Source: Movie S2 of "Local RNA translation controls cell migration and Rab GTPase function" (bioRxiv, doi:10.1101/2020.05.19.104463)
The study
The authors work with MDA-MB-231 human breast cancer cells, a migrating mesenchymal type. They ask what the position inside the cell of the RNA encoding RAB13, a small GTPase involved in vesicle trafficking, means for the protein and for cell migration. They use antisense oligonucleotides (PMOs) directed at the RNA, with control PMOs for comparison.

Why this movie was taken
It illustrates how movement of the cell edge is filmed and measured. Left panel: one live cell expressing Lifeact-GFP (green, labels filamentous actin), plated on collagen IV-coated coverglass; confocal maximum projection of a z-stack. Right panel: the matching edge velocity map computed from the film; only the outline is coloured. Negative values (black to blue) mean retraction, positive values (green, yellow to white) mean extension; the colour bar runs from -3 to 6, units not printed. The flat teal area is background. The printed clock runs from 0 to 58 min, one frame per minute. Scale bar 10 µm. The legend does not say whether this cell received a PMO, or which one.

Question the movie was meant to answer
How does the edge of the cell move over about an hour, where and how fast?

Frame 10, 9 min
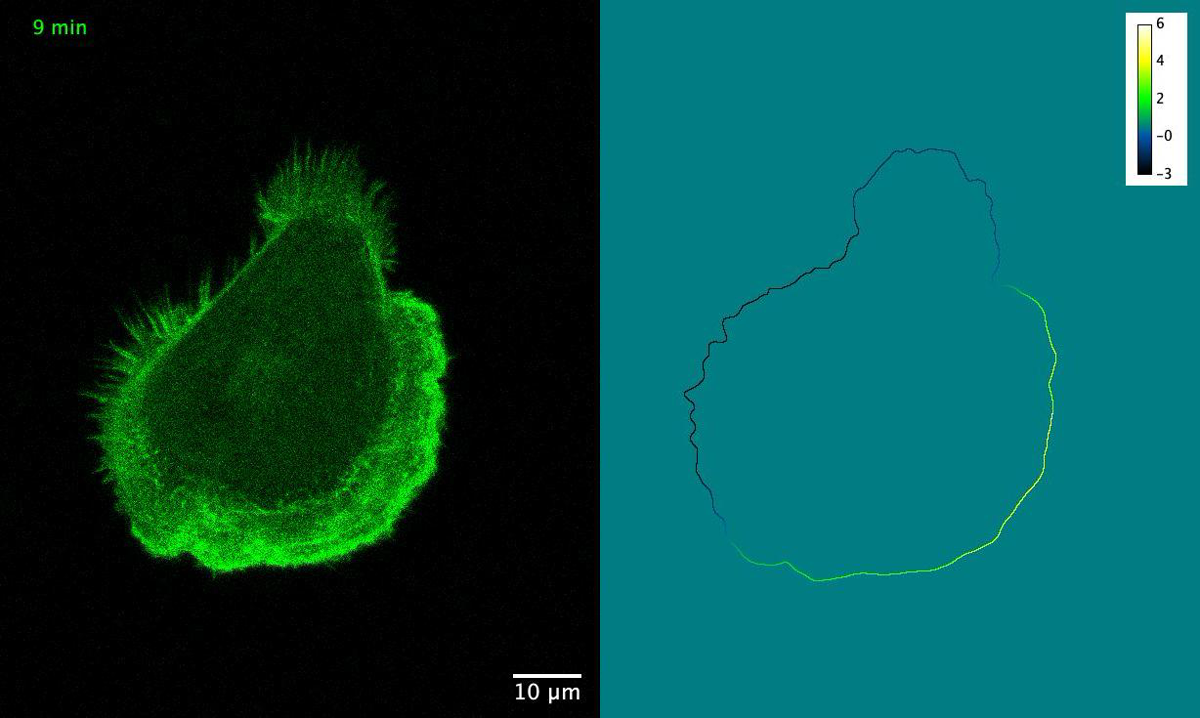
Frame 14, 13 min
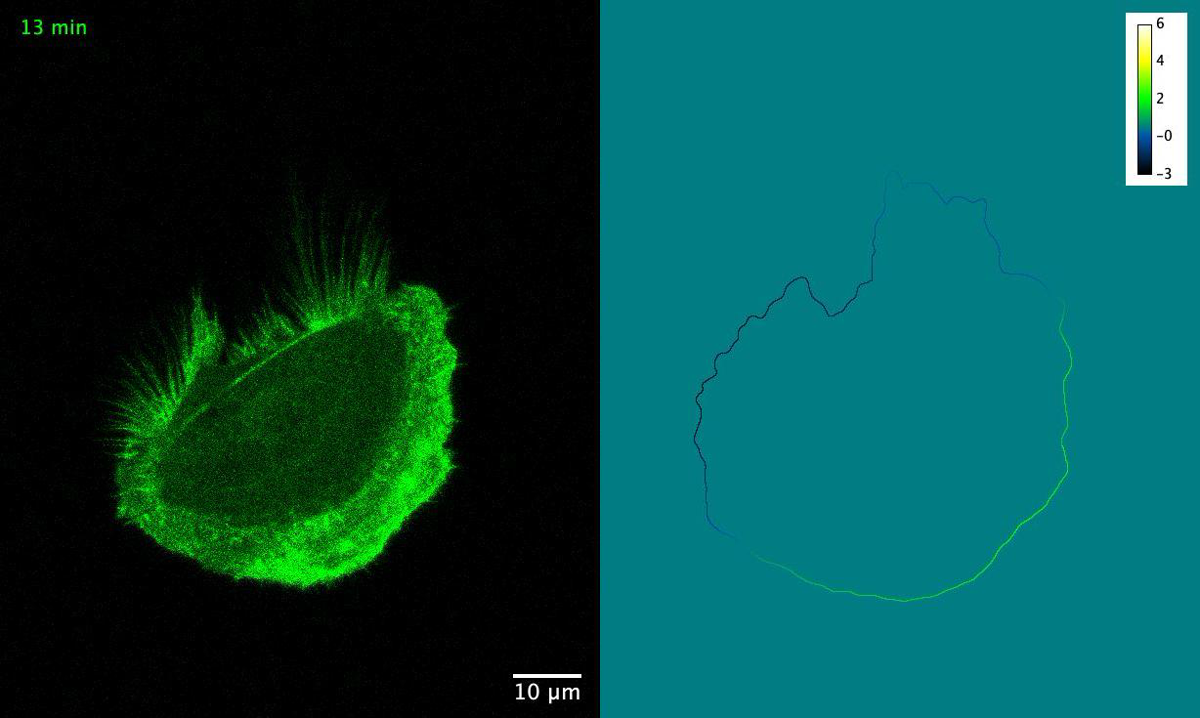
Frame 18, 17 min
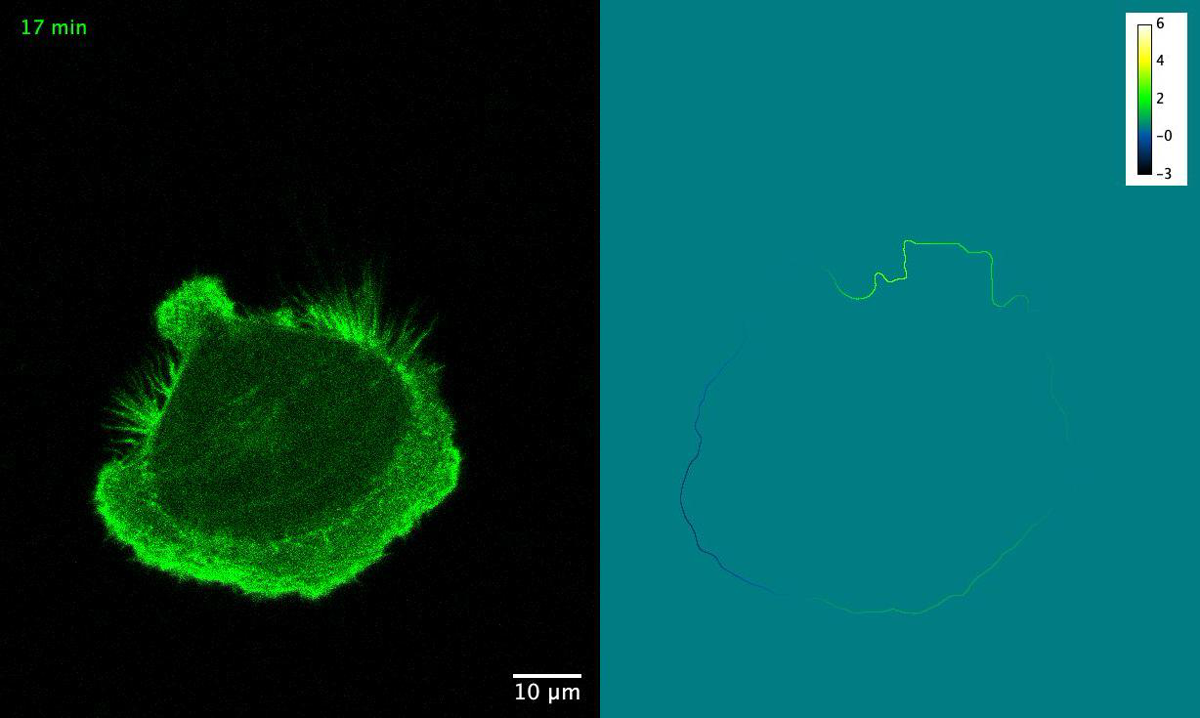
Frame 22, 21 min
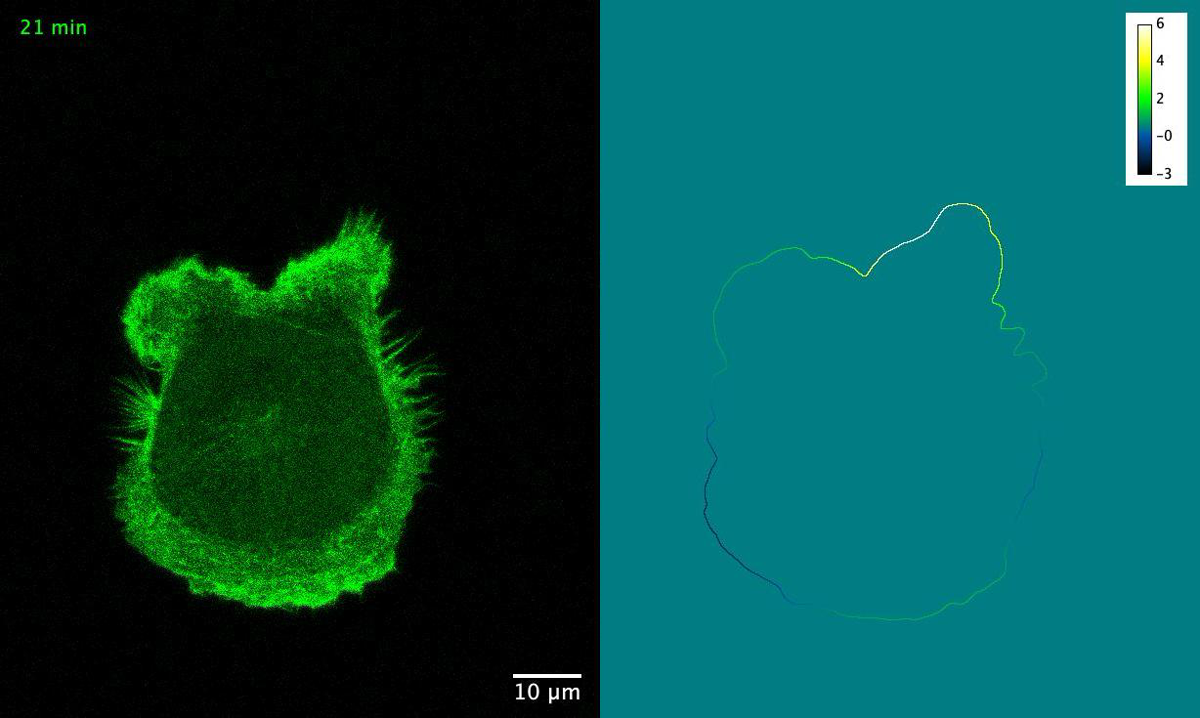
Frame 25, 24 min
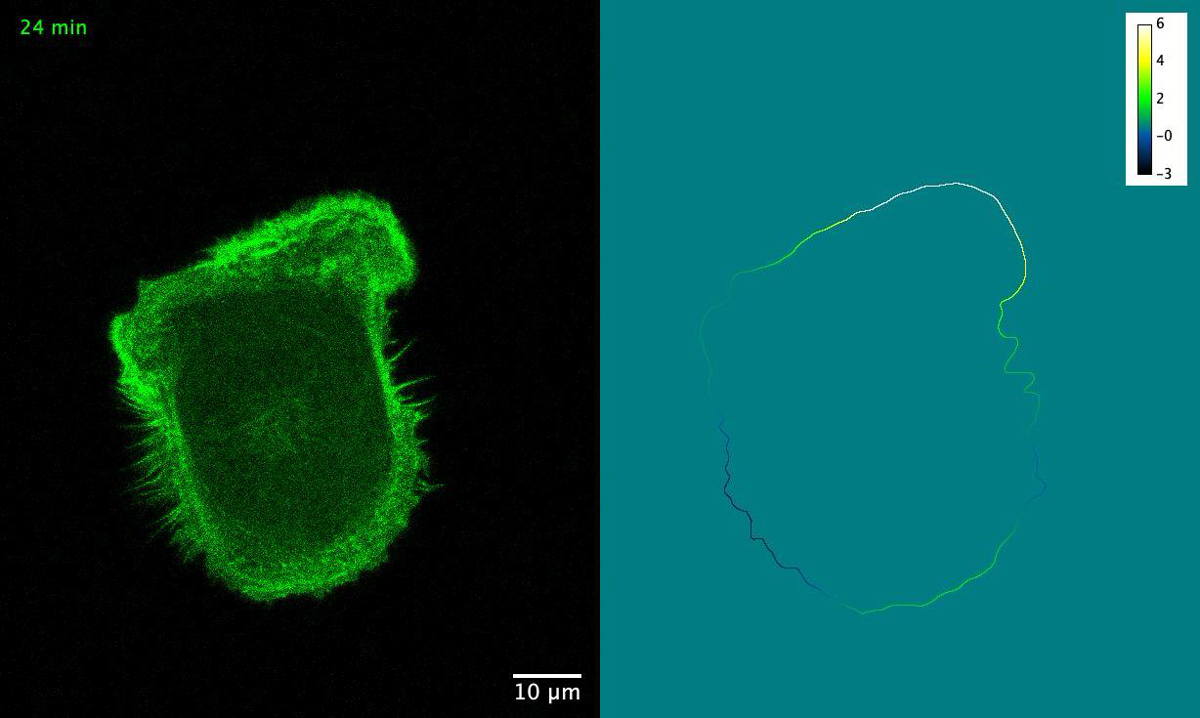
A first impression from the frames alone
The cell's old rear re-expands past its bundle with F-actin-poor cytoplasm before a lamella forms, stranding the bundle inside the cell. At 13-14 min the bundle that lined the rear edge lies inside the cell, with dim, body-like cytoplasm between it and the fibre bases. By 16-17 min the edge has moved well outward, while the bundle is a short interior line that fades. Much of the re-expanded zone looks as dim as the cell body, unlike the dense lamellae that advance elsewhere. Inference: the first step of the reversal may be passive or pressure-driven, with cytoplasm pushing past a cable that has detached from the membrane, and branched-actin lobes following at 17-21 min. Blebs escaping a detached cortex are established; a broad sheet doing this as the first step of a polarity reversal is less often described. Alternatives are that the cable sits on the dorsal surface and the ventral edge never followed it, or that a max projection overlays two heights.

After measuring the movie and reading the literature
Rear actin cable left inside behind new lobes
In one cancer cell whose rear turned into a front, the actin cable lining the rear was left inside the cell and faded, twice; in neither case was dim cytoplasm seen to push out before actin-rich material appeared at the edge, although the order within the first minute of one case is unresolved.

The decisive tests (membrane marker, z-stack, imaging every few seconds, Arp2/3 or myosin inhibition) could not be run, so cause is untested and everything below concerns one cell with two events.

A migrating cell's rear is often bordered by a taut, inward-curving actin cable with retraction fibres behind it. The first reader saw this cable end up inside the cell as the rear became a front, and proposed that actin-poor cytoplasm passed it before any lamella formed. The stranding is real in 2 of 2 events. The proposed order is clearly seen in 0 of 2.

Event 1: at 12 min the cable is the edge. Over four minutes it shifts inward by about 4.7 um and fades, while a strip of body-like brightness outside it widens to about 8 um. On the opposite concave side the cable stays within about 1 um of the edge for 18 min, so the gap is not made by the method. At 13 min the dim strip reaches past the previous cell edge in only 25 of 91 columns, mostly on the left: elsewhere the gap opens because the cable moves in. In that same frame actin-rich material outside the strip rises above the earlier fibre level in three of four segments. A strong rim borders 60 of 91 columns at 13 min and 88 of 91 at 14 min. Fringe and gap thus appear together at this sampling; 31 columns without a strong rim at 13 min leave room for a brief passive step.

Event 2, under the right lobe, is clearer. The actin-rich lobe grows to about 13 um while the dim zone still ends beside the cable; the zone then moves out within a minute or two and the cable fades in place.

The best account, an inference, is routine rear-to-front switching: lobes form at fibre roots, cell body fills in behind, and the cable is left at their base and lost. A dorsal cable in the projection remains possible.

The source paper reports mean edge speeds; Figure 5D shows this cell only before the event. Its velocity outline runs over retraction fibres and marks retraction where the left lobe grows. Concave arcs at lamellipodial bases are known to move inward (PMC3396643), and MDA-MB-231 cells on microlanes compact, stall, expand and then form a lamellipodium (PMC7153896). What remains new is a one-minute view of both together at a spontaneous reversal: a modest, single-cell example.

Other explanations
1. Pressure- or bleb-like cytoplasm passes a detached cable before actin assembles (first reader). For: strip as dim as body in the centre; 16 of 91 columns without rim and 25 of 91 with dim advance at frame 14. Against: ragged fringe, not a smooth bleb; 88 of 91 columns rimmed a minute later; lobe first in event 2. A sub-minute phase in event 1 is not excluded. About 0.12.
2. Dorsal cable: it lies at or slides to another height and the ventral edge did not follow. For: maximum projection, no membrane marker. Against: at frame 13 it coincided with the visible edge and fibre roots. Untested. About 0.15 as the whole account.
3. Cable rupture as trigger: it looks broken near the left lobe at frame 14 (by eye). Against: event 2 shows no visible break. About 0.05.
4. Splicing, drift or noise: rejected.

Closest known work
Nearest opened: PMC3396643 (Shutova 2012): after blebbistatin washout, filopodial roots merge into concave arcs at the lamellipodial base, which move retrogradely into the cell. Same: concave edge bundle becomes internal while lamellipodia act outside. Differs: drug washout, not a spontaneous rear; bundles thicken, here they fade. What is left as new: a one-minute description at a spontaneously reversing rear, one cell.
PMC7153896 (opened): MDA-MB-231 on microlanes compact, trailing edge stalls, cell expands again, then a lamellipodium emerges. Same line and sequence; 10 min sampling, no cable in the passages read.
PMC4484447 (opened): edge actin bundles flow inward to body stress fibres, PC3, Synpo2 overexpression.
PMC11378911 (opened): Rho/ERM raise actin-membrane attachment in retractions; related mechanism only.
PMC4167701 (opened): lamellipodia and filopodia adhesions; related only.
PMC3646481 (Burnette 2011): tried, not in the open collection; a lead only.

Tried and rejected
My first draft said the dim zone did not pass the old cable at frame 14; that holds for the centre and right segments only, and is withdrawn as a general claim. It also dated the left lobe to 12 min by eye; dense fibres there already gave the same intensity, so that is withdrawn. First edge threshold gave jumping edges; replaced by checks. Cable positions after it fades (frame 18; frame 17 in the far segment) are not used. The frame-13 row of the rim test and the frame-16 row of event 2 are not informative. Body-area segmentation was too noisy to show inflow; whole-cell area has its minimum, 1834 um2, at frame 15. Ten searches found no paper on a stranded rear cable as the first step of spontaneous reversal; they cover titles and abstracts only.

